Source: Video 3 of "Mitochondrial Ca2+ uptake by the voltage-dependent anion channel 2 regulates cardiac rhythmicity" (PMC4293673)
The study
The authors use zebrafish tremblor (tre) mutants, which lack a working heart-specific sodium-calcium exchanger (NCX1h) and so have a defect in removing calcium from heart muscle cells. Earlier work described unsynchronized, fibrillation-like contractions in these mutants. The authors screen chemicals on tre embryos and study how calcium handling relates to the heartbeat.

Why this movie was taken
It belongs to a set of four showing hearts at 2 days post fertilization (dpf): wild type, tre, tre with the synthetic compound efsevin, and wild type with efsevin. This one is a tre embryo treated with efsevin. It is a single-panel, colour transmitted-light view of the heart region of the embryo; no fluorescent marker or calcium sensor is apparent. There are no labels, clock or scale bar. The dose and treatment start for this embryo, the frame interval and the scale are not stated.

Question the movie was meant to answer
How does the heart of an efsevin-treated tre embryo move over time, and what are the pattern, extent and coordination of any contractions?

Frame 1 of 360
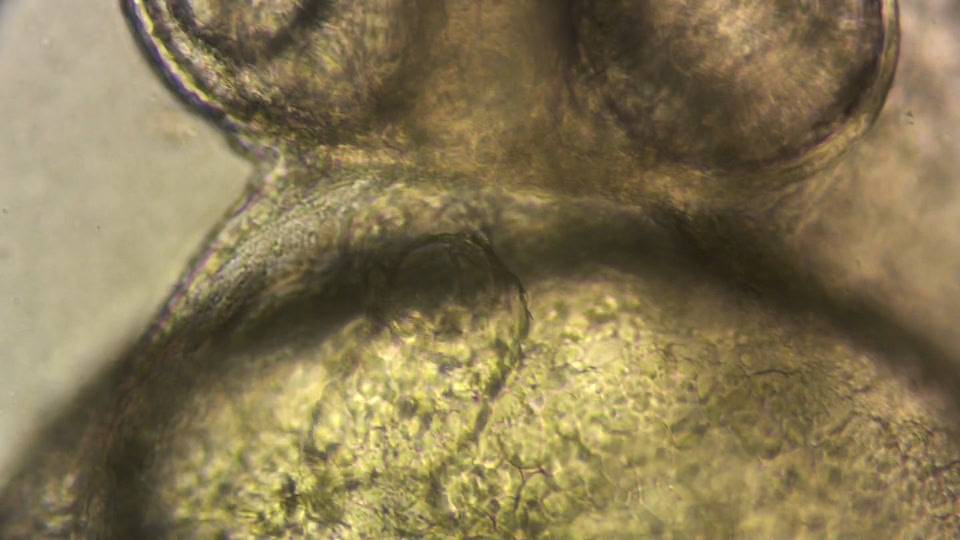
The heart at 2 dpf is a two-chambered tube, an atrium feeding a ventricle, lying between the head and the yolk in the fluid-filled pericardial space. Its wall is thin cardiac muscle lined by endocardium. In a normal beat, pacemaker cells near the inflow fire, and excitation spreads from myocyte to myocyte through gap junctions, so the atrium contracts before the ventricle. In each myocyte, calcium entry triggers release from the sarcoplasmic reticulum and the sarcomeres shorten. SERCA then re-stores calcium while NCX1h exports it, allowing relaxation. Without NCX1h, tre myocytes overload with calcium in earlier work (PMC5576919), and probably release it out of step, which would explain the fibrillation-like contractions. The experiment asks how the heart moves when efsevin, reported in other work to act through the mitochondrial channel VDAC2 (PMC7279994), is present.

Here, below the two eyes, a thin, smoothly arched wall crosses the shadowed yolk margin and continues down over the granular yolk, outlining at least one rounded chamber. Its flank over the yolk is nearly straight and drawn as one heavy line, which would suit shortened myocytes, so the chamber may be contracted rather than full; its identity (perhaps the atrium) and its phase are uncertain. The tissue is unstained, so contrast comes only from refraction and absorption. One frame cannot show whether this heart beats, quivers or is still; coordinated wall movement is what to look for next.

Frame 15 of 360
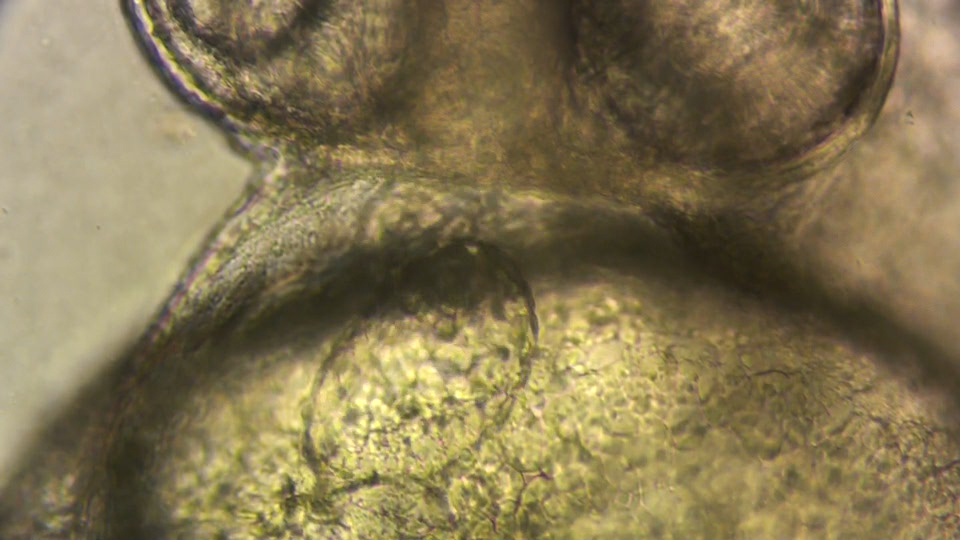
The myocytes of this chamber are ending a contraction and relax together. The flank over the yolk is already at its narrowest in frames 1 to 3 and then bows outward, so the shortening itself began before the movie. Around frames 6 to 8, while that flank is opening, the roof and upper flank are pulled briefly toward the yolk and the tissue just headward of the roof jerks aside; both then swing back. By frames 13 to 15 the chamber is a fuller, nearly continuous oval over the yolk, probably as blood returns to the slackened wall.

The wall moves as broad segments in order, lower flank first and head end a few frames later, without scattered patches twitching separately. That fits excitation spreading through coupled myocytes better than fibrillation, and the late pull could be a second chamber contracting, although recoil could add to it. Relaxation requires cytosolic calcium to fall despite the loss of NCX1h. SERCA probably does much of this, and mitochondrial uptake through VDAC2, enhanced by efsevin, might help contain stray calcium; no calcium is measured here.

One excursion cannot establish rhythm, or whether atrium and ventricle alternate. Repetition is the next test.

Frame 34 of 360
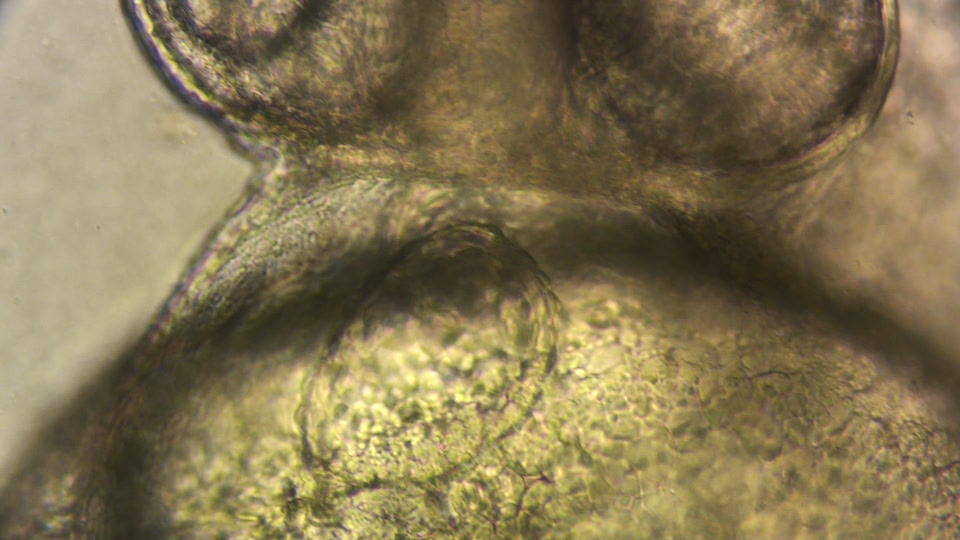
The chamber is still in diastole: its myocytes stay relaxed and the wall keeps yielding outward, so the oval at frame 15 was only partly filled. The free flank and the roof toward the head move out steadily until about frame 25, then creep, reaching a broad, taut dome by frame 34. That slowing suggests filling pressure is approaching the wall's elastic limit. This thin, distensible sac against the yolk, where venous blood returns, is probably the atrium.

As it expands, the flank and roof resolve into an outer and an inner contour. These may be myocardium and endocardium separated by cardiac jelly, though two overlapping parts of the curved wall could look the same.

No local twitch or indentation interrupts the expansion in the frames sampled. Such sustained, wall-wide relaxation implies that cytosolic calcium stays low between beats, with few stray releases strong enough to cause shortening, unlike the fibrillation described in untreated tre. No second contraction has begun, so rhythm remains untested.

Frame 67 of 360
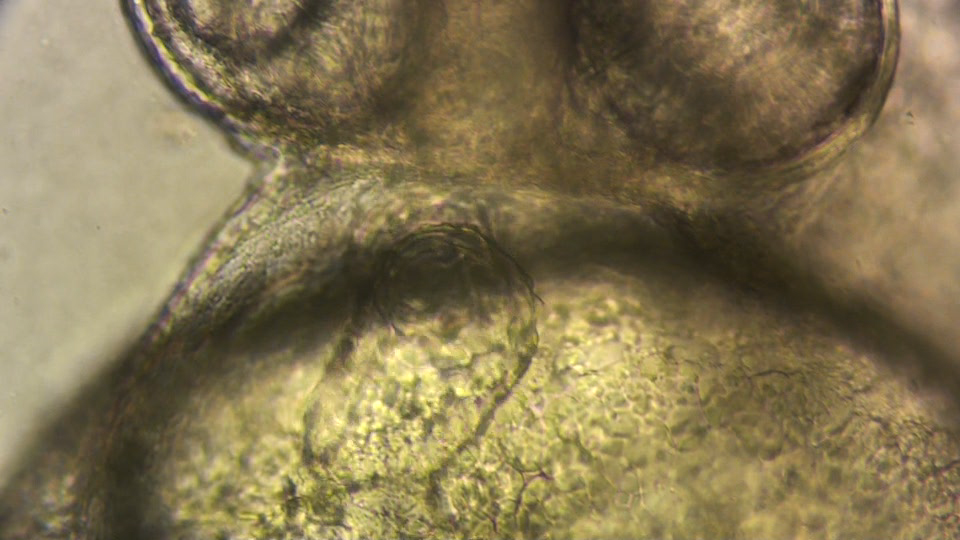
The myocytes have begun another contraction, and this time its onset is visible. The chamber holds its full diastolic dome to about frame 45 and draws in only slightly by frame 56. Around frame 61 the lower flank over the yolk darkens and sharpens, and by frame 67 both flanks have moved inward and the lower one has straightened toward its shape in frame 1. The paired contours there merge into one heavier line, which fits a wall thickening as its cells shorten, though a change in viewing angle could contribute.

The lower flank leads the roof, which has hardly moved yet, perhaps because excitation starts near the inflow. A long quiet filling phase followed by a chamber-wide squeeze suggests that stored calcium is released in step, on a triggering impulse, rather than leaking at random.

From about frame 45, before the squeeze, the tissue just headward of the roof begins to spread slowly away from the chamber, and nested arcs appear under the roof. This is where a ventricle would lie, so it could be filling, though displacement or folding of the lining could look similar. Two contractions suggest repetition but do not yet establish a regular rhythm.

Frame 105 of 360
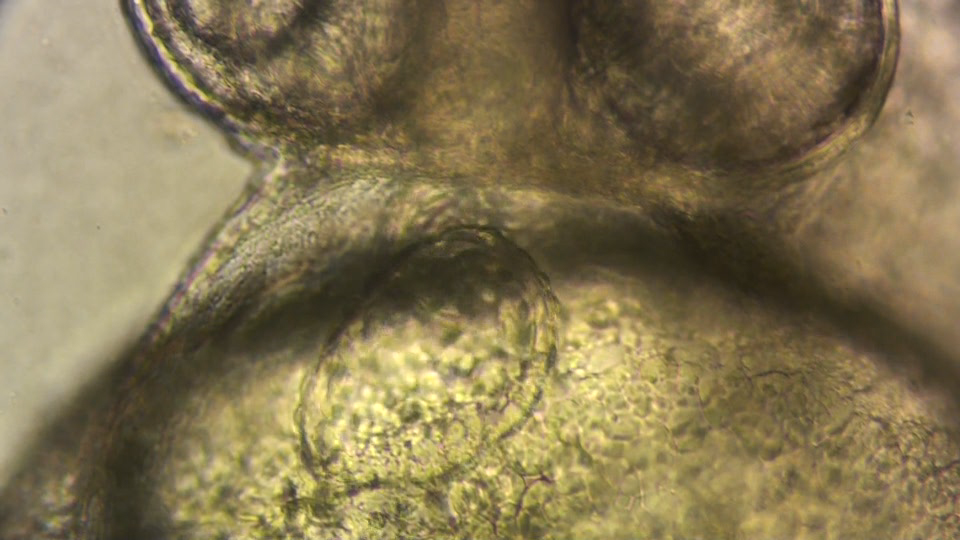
The heart completes its second beat and refills, repeating the first cycle closely. The myocytes are most shortened around frame 73, when the flanks are narrowest, roughly a third closer together than in diastole, and the lower one is straight. By frame 80 that flank has already bowed outward, and by frame 105 the chamber is again a broad dome with paired contours. This beat follows the first, already near its peak in frame 1, by about 71 frames, so a single pacemaker probably drives both. Two beats still give only one interval.

At frame 73 a rounded, wavy-edged contour sits under the roof. Around frames 76 to 79, as the lower chamber begins to widen, the roof is pulled sharply down and blurs, and the tissue headward of it is carried abruptly aside and then swings back by about frame 90, as at frames 6 to 15. A ventricle contracting just after the atrium would explain this second, brief movement, although recoil of a folded inner lining could look similar.

Prompt, wall-wide relaxation again implies that calcium is cleared without NCX1h, presumably largely into the sarcoplasmic reticulum; efsevin's mitochondrial contribution cannot be seen here.

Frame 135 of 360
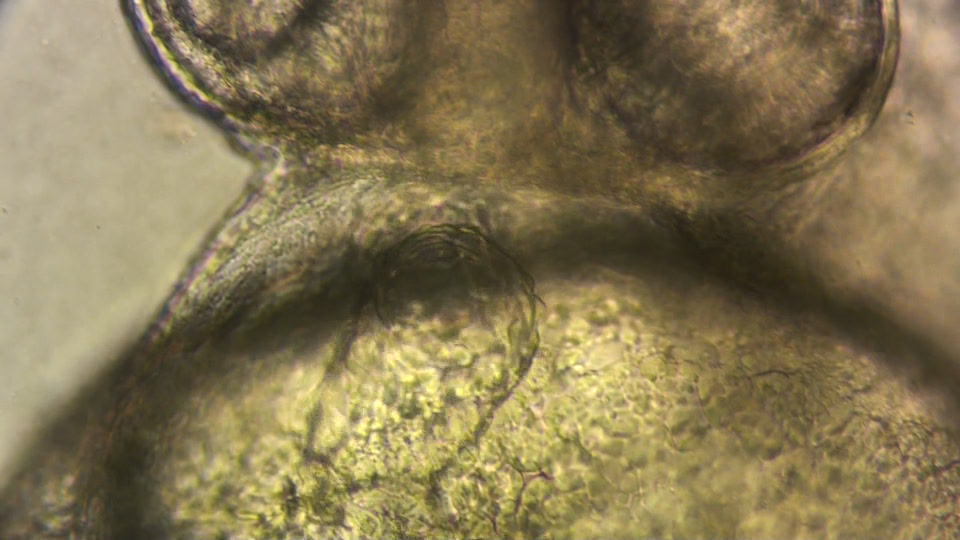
The pacemaker has fired again, and a third contraction is under way. The myocytes stay relaxed through a long diastole, with the dome nearly unchanged to about frame 115 and only slight reshaping by frame 125. At frame 130 the lower flank straightens and its paired contours begin to merge while the roof barely moves. By frame 135 both flanks have drawn sharply inward, much as at frame 67. That gives a second interval of about 68 frames after a first of about 71, so a regular rhythm is now better supported, though its rate is unknown.

The lower flank again precedes the roof, which strengthens the case for excitation spreading from the inflow side. No isolated twitch interrupts the pause, so the calcium stores are probably being held until triggered.

The tissue headward of the roof again spreads slowly away from about frame 117, and a rounded contour and nested arcs appear under the roof by frames 120 to 125, before the main squeeze. Folding of the lining by shortening therefore explains them less well; a ventricle relaxing and filling could, though its identity is not proven.

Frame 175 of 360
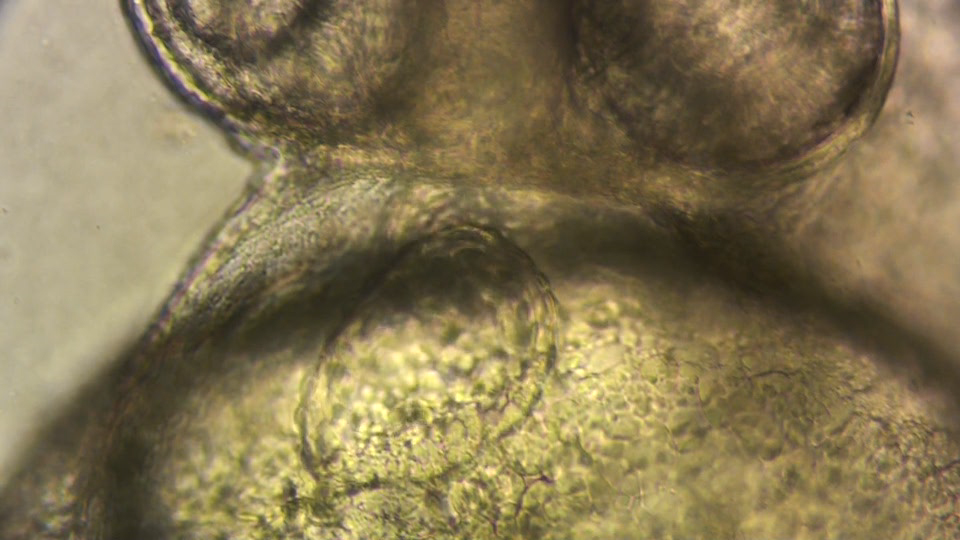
The third beat ends in full relaxation, and this time the returning blood is visible. The myocytes are most shortened near frame 142, about 68 frames after the previous narrowest point. The lower flank has bowed out by frame 148, and from about frame 154 two small round bodies, almost certainly blood cells, enter from the inflow side over the yolk. They move into the lower chamber by frame 167 and slow as filling slows, reaching a broad dome with paired contours by frame 175. The chamber therefore fills from the yolk side, as an atrium should.

Around frames 158 to 165 the flank opposite the lower one moves slightly inward and back, a small deflection absent from the other refillings. It could be a weak local contraction from stray calcium release, or a push from entering fluid; it did not spread. SERCA and mitochondria only store calcium inside the cell, so without NCX1h, steady beating would also need another export route, perhaps the plasma-membrane calcium pump.

The rounded contour under the roof is distinct at frame 142. Around frames 144 to 147 the roof is pulled down and the headward tissue jerks aside, repeating frames 76 to 79. Recurrence at the same phase favours a ventricle that contracts just after the atrium, though recoil remains possible.

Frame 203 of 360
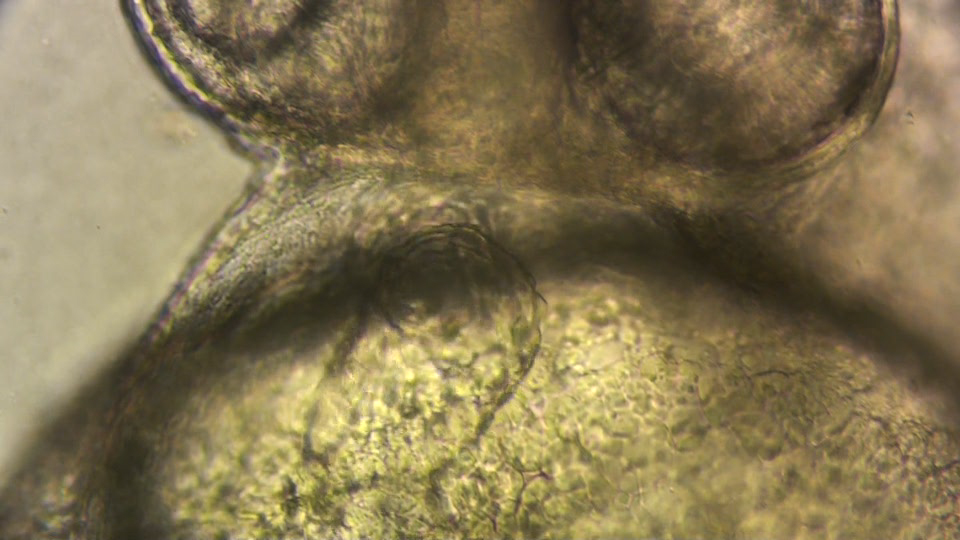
The pacemaker has triggered a fourth contraction on schedule, and it drives blood backward. The myocytes stay relaxed through about frame 184, with the dome at full size, while the two blood cells drift toward the middle of the chamber and almost stop. By frame 198 the lower flank has straightened and its contours have closed together while the roof has hardly moved, and by frame 203 both flanks are pulled inward. Between frames 200 and 203 the cells are swept back to the inflow edge over the yolk. At least part of the squeeze therefore pushes blood the wrong way, as can happen when no competent valve guards the inflow.

This matches frames 67 and 135 in phase, and successive beats are about 71, 68 and 67 frames apart. Three near-equal intervals now argue strongly for one dominant pacemaker, and the repeated flank-before-roof order for a fixed excitation path, rather than competing, scattered activity.

The rounded structure under the roof emerges by frames 189 to 194, before the main squeeze, and is distinct with nested arcs at frame 203. Its regular lead again fits a ventricle relaxing and filling, although roof folding is not excluded.

Efsevin's role remains inferred: such constancy suggests that each beat begins from a similar calcium load.

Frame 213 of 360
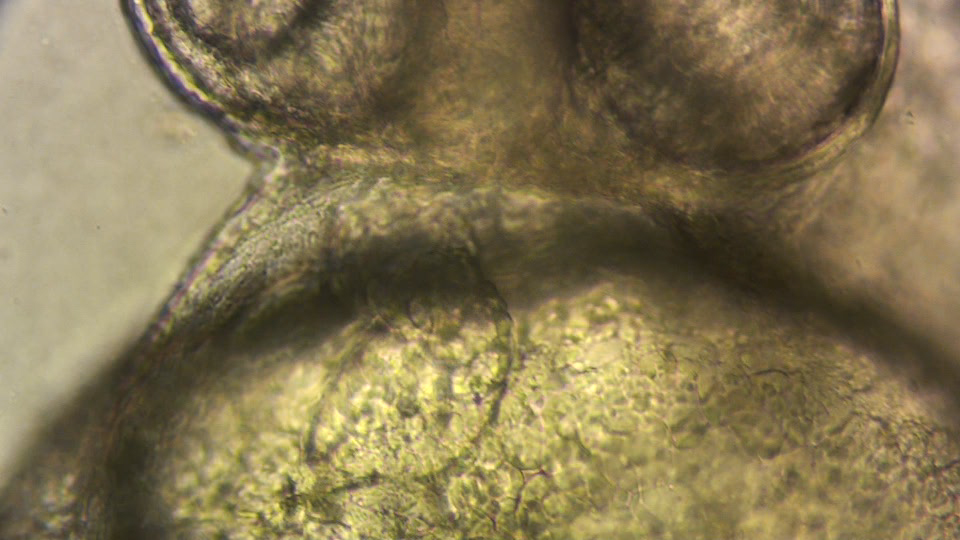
The fourth beat reaches its peak here, and movement passes from the lower chamber toward the roof. The myocytes of the lower flank shorten first: by frames 205 to 206 that wall is thick and kinked, and the chamber is narrowest around frames 208 to 210, about 67 frames after the third peak. The two blood cells are pushed out beyond the inflow end by frames 204 to 206 and stay there through the peak. The rounded contour and nested arcs under the roof persist through this squeeze, then blur between frames 210 and 213 as the roof and upper flank are tugged sharply inward and down and the tissue headward of the roof is carried abruptly aside. Meanwhile the lower flank is already bowing outward, so relaxation begins there while the upper region is still moving in.

This overlap, repeated from earlier beats about four frames after the lower chamber is narrowest, favours a real delay between two segments, probably atrium then ventricle, with excitation slowed at the canal between them, as voltage mapping shows in wild-type embryos (PMC4161048). The tug is brief, so recoil or a wave within one chamber remains possible. Such ordered handover requires intact coupling and calcium release in sequence, rather than the scattered releases expected in fibrillation.

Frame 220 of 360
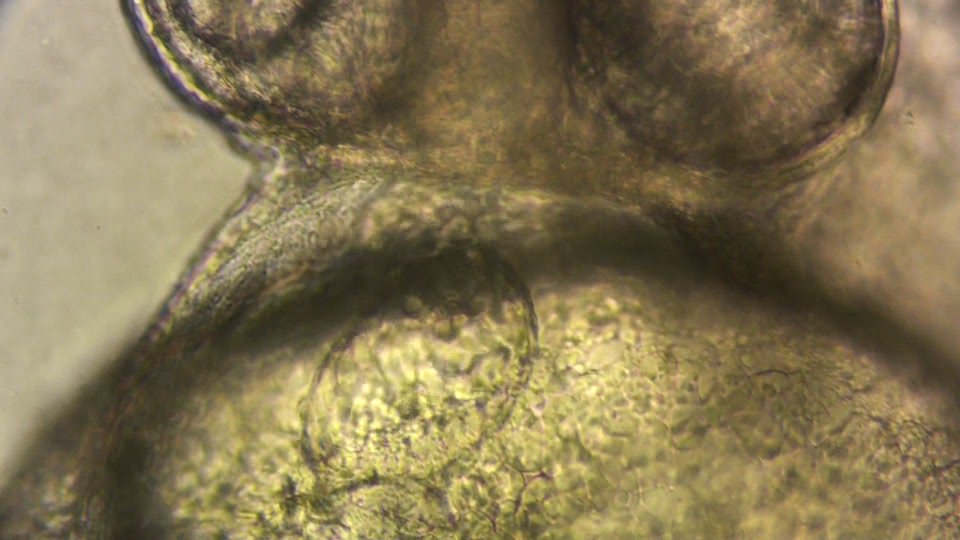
The myocytes of the lower chamber now relax along the whole wall, ending the fourth beat, and the chamber refills quickly. The upper flank, still drawn in at frame 213, is moving outward by 214 to 215 and joins the lower flank in one smooth arc by 217. The blood cells expelled at the peak re-enter from the inflow side between frames 214 and 217 and are carried to mid-chamber by 220. Their speed shows directly that early filling of the slack wall is fast.

The tissue headward of the roof, thrown aside at frames 210 to 213, swings back at the same time, fastest near frame 219. That would fit a ventricle emptying while the atrium fills, but passive return of a displaced heart could produce it too.

A dark, rounded spot forms within the chamber near its roof, sharpest around frames 217 to 218 with folds converging on it, then shifts toward the head and flattens by 220. The same spot appears at this phase of earlier beats (frames 82 and 150), so it is a fixed structure rather than passing blood cells, possibly the atrioventricular canal seen end-on or puckered lining.

Relaxation leaves no region visibly held tight, so cytosolic calcium probably falls throughout the wall without NCX1h.

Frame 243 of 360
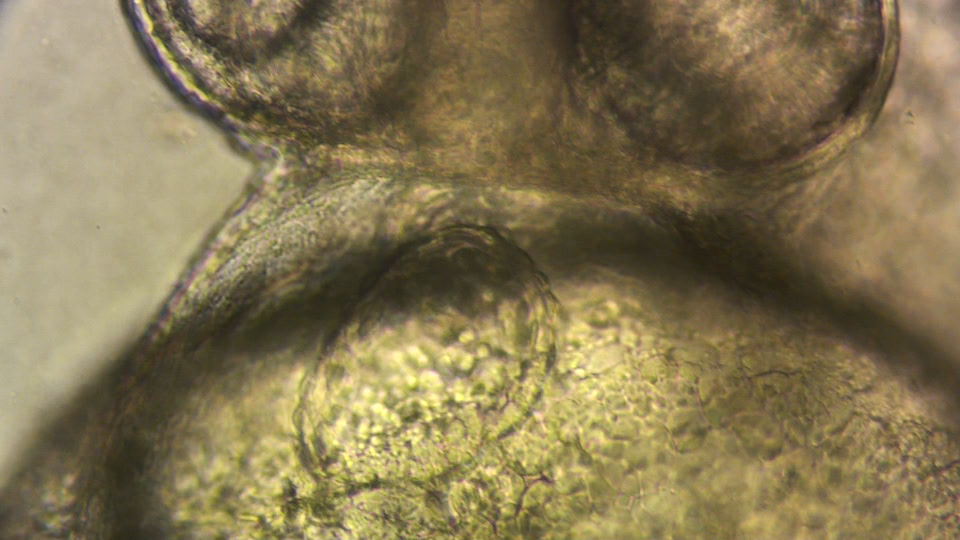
The heart is in diastole after its fourth beat: the myocytes stay relaxed and the chamber refills. The roof, blurred and low at frame 220, sharpens and rises by about frame 224, and the flank over the yolk bows outward mostly by 231. Expansion then slows to a broad dome by 243, about 34 frames after peak contraction. The earlier beats reached the same state at that delay, so relaxation as well as triggering is reproducible.

The two round bodies inside the outline are the blood cells that re-entered at the start of filling. They travel from mid-chamber at frame 220 into the half nearer the head by 226 to 240, farther than in the previous diastole, and slow as the wall stops expanding. Net flow therefore runs from the yolk toward the head despite the backward push of the last contraction.

The paired contours separate again as the wall stretches. A fixed volume of cardiac jelly should thin under stretch, so overlapping parts of the curved wall are a strong alternative.

No twitch interrupts filling here, so any stray calcium release probably stays too small or local to shorten the wall. Efsevin-enhanced mitochondrial uptake could contribute, but this movie cannot test it.

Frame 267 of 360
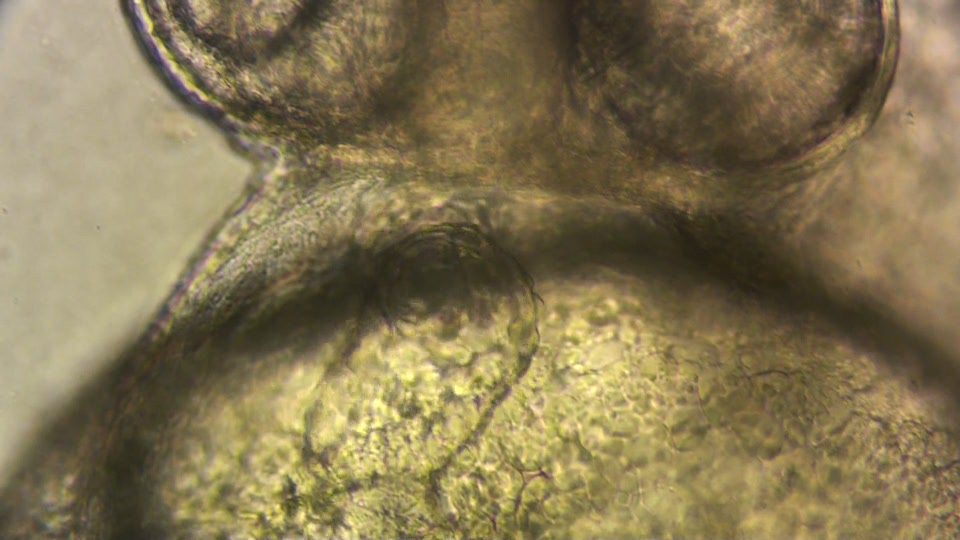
The pacemaker has triggered a fifth contraction, again on schedule. The myocytes stay relaxed through a long diastole, with the dome almost unchanged to about frame 251 and reshaped only slightly by 259. By frame 263 the lower flank's paired contours are closing together, and by 267 they have merged into one heavier, straightened line while the opposite flank has moved inward and the roof has barely shifted. This matches frames 67, 135 and 203, so onsets are 64 to 68 frames apart, the latest interval being the shortest, and the flank-before-roof sequence recurs.

The two blood cells drift on toward the head end, lie close under the roof by about frame 258 and are lost from view as the squeeze begins. This time they are not seen swept back to the inflow, so they may have passed toward the ventricle, or merely left focus.

The tissue headward of the roof begins to spread away by about frame 250, and the rounded structure under the roof gains a clear lower edge by about 255, before the main squeeze, as in the previous beats. That fits a relaxing ventricle bulging as it fills, though early puckering of the lining is possible.

Such a stable interval suggests that stray calcium release is not resetting the pacemaker.

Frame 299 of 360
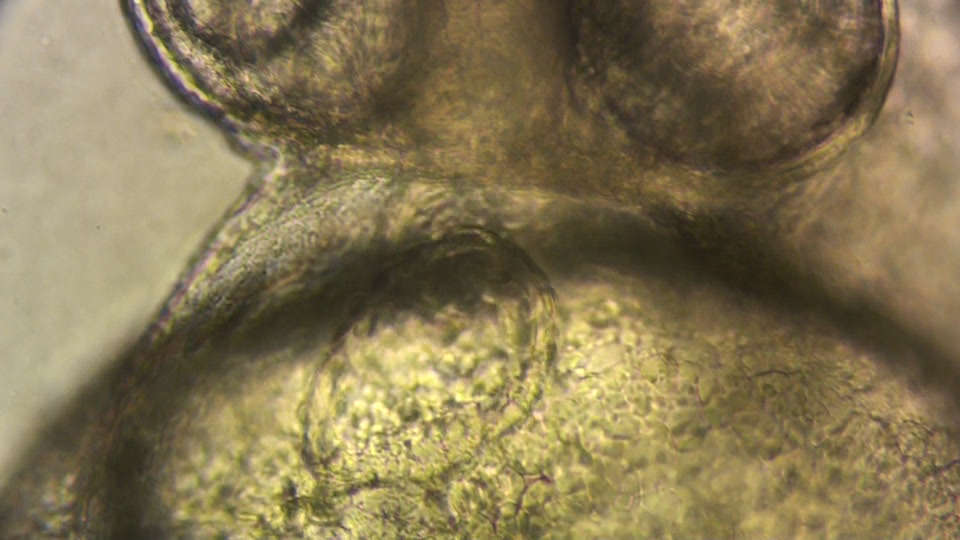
The heart completes its fifth beat and refills, with movement again passing from the lower chamber to its upper end. The lower myocytes are most shortened around frame 272, where their wall is thick and straight. Around frames 274 to 278 that wall begins to bow outward while the roof drops and blurs, the upper flank is tugged in and the tissue headward of the roof jerks aside. Repeating the fourth beat's handover at nearly the same delay supports two coupled segments, probably atrium then ventricle, though a wave within one chamber remains possible.

Both flanks have relaxed into one smooth arc by frame 283. The roof sharpens by 288, and expansion slows to a broad dome by 299.

No aftercontraction follows. In most heart muscle, NCX turns stray calcium release into depolarizing current; lacking NCX1h, tre cells should largely lose that trigger, but calcium waves could still shorten myocytes directly. The quiet wall argues against large waves, perhaps because mitochondria buffer local releases. No blood cells are seen crossing the chamber in this refilling, so flow cannot be followed here as it could in the previous two.

